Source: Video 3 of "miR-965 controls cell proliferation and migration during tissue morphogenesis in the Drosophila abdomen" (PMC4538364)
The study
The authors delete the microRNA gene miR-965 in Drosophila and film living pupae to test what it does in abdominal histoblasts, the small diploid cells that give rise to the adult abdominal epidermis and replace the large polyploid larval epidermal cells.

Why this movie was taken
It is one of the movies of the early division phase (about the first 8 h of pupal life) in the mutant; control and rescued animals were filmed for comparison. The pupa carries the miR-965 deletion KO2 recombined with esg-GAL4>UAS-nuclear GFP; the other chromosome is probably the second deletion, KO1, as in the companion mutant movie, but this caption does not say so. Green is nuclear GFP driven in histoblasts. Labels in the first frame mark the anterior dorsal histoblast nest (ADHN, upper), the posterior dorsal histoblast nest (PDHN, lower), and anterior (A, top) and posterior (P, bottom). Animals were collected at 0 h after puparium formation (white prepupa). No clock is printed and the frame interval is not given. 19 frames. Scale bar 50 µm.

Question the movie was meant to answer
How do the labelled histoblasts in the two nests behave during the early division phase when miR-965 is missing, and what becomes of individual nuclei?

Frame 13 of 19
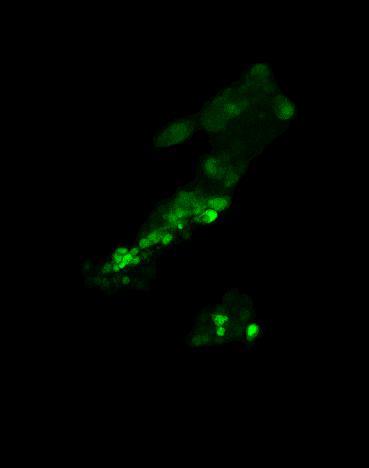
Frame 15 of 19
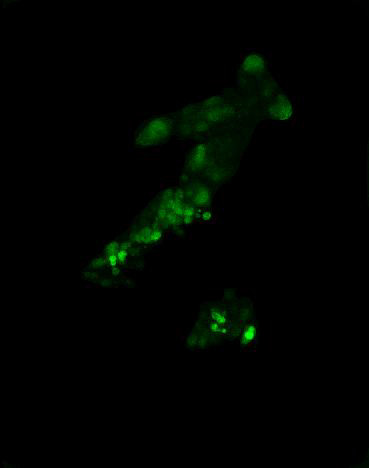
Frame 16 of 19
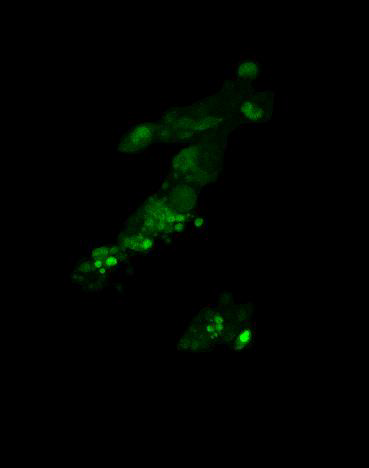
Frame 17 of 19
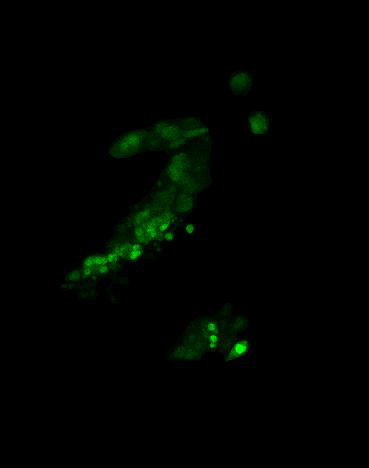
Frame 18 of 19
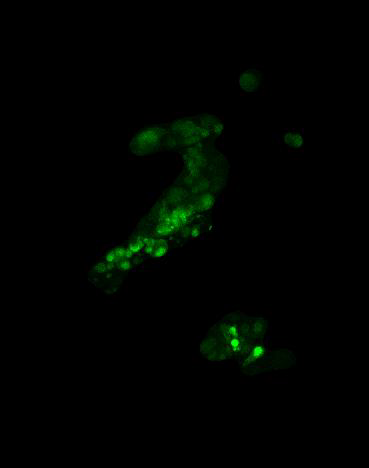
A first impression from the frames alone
The hook withdraws from its outer bend within about three frames, leaving two bodies behind. Seen: the broad outer bend is still faintly continuous at frames 14-15, thins to a bridge at 16, and by 17 the hook is shorter and sharply folded while two rounded bodies stand alone. The change is large relative to the common shift of both nests. Inference: the tissue may recoil under tension after a junction fails, or thin cytoplasm at the bend may die or empty while the nest compacts. Either would point to an adhesion or tension failure distinct from division timing. Tilt or defocus of the bend could contribute.

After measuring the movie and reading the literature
Apparent nest tearing is mostly background cropping
In one movie a strip of fly abdominal precursor cells seems to tear at its bend and leave two cells behind, but most of the last 'bridge' is as dim as background inside an outline that changes from frame to frame, with small tissue shifts and some probable cell loss beneath it.

What could not be tested comes first: the unprocessed stack is not available, no membrane, myosin or death marker was imaged, and this is one event in one nest of one animal.

During early pupal life the anterior histoblast nest of this miR-965 mutant is bent like a hook. The first reader saw the hook withdraw from its bend over frames 14-17, leaving two round bodies. The displayed change is there, but recoil is not supported.

The surround has been cut to black. In 11 of 11 frames checked the hook drops from about 12-17 grey levels to zero across its edge; four of them keep corner patches of real background at 9-11. Where background was kept, in Video 8, the centre is brighter than the corners. I aligned the nest and asked what vanished. Of the pixels lost between frames 16 and 17, 66% were below 16 levels and 80% below 20; kept tissue had medians near 30. For frame 14 the answer is less clean: 61% were below 20, so about 39% were brighter, including parts of displaced cells. The posterior nest's outline also jumps, with a background-dim tail in frame 18 alone. I infer frame-by-frame cropping; the Methods mention only ImageJ and Photoshop.

Real change remains. The nests shift by different amounts. Relative to the anterior nest, the hook tip moves about 10 um outward and the upper body lags about 7 um; their gap opens about 15 um and about half closes. The arm does not visibly shorten, and its tip was drifting from frame 10. Elbow nuclei are lost or unresolved, and area above 20 levels falls 28%, which speaks for some cell loss.

The two bodies differ. The upper persists at 10-13 um across. The right one is two-lobed, moves off and falls from 15785 to 491 summed units, consistent with a dying cell. The paper reports fragmenting, disappearing nuclei here.

None of five companion movies shows this retraction in sampled frames. Figure 3A shows a different mutant nest without it; Figures 3-S2 and 5-S2 add none. Known recoil in histoblasts follows laser cuts; three of the four searches returned histoblast papers and none announced spontaneous nest tearing in title or opening.

I put cropping over modest movement and cell loss at 60%, cell death as main cause at 28%, tilt at 8%, recoil at 4%.

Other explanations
(1) Loss of elbow cells by death, survivors left. For: elbow nuclei dim and break up, right body becomes two-lobed and fades, the paper titles the video 'apoptosis', and 39% of pixels lost from frame 14 are above 20. Against: no death marker; defocus or bleaching also dims. About 28% as main cause; a likely contributor to the best explanation.

(2) Tilt, defocus or animal movement as main cause. For: the two nests shift by different amounts at 14-18; upper body dims after 15. Against: nest body stays resolved. About 8%.

(3) Recoil under tension after a junction fails. For: about 15 um of relative opening over frames 14-16. Against: the tip moves outward, from frame 10; no visible arm shortening; about half reverses by 19; it coincides with a whole-field shift. No membrane or myosin marker and no control cut. About 4%.

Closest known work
Nearest, opened by passage: PMC4538364 (source): same movie, nuclei fragment and disappear; it does not describe the hook's apparent withdrawal. What is left as new is only a caution that the outline at the bend is set largely by image processing.
PMC2672598 (opened by passage): normal prepupal divisions at 1-8 h APF; dying or delaminating histoblasts rare (5% in egfr clones, not significantly different from wild type, Stages 1-2); no nest tearing in passages read.
PMC8967408 (opened by passage): recoil of histoblast junctions after laser cuts at the pupal stages tested; induced, not spontaneous.
PMC11175506 (not opened, abstract only): larval histoblasts go from tensed to folded outlines; other stage.

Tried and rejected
Recoil: tip, arm nuclei and bodies tracked against nest registration; outward drift and no visible shortening. Pure mask effect: rejected as complete account, since 39% of pixels lost from frame 14 are >=20. Both bodies equivalent: rejected, one persists and one fades. Mask variation only at the hook: rejected, PDHN outline also jumps. Checks failed on an import and gave no data.

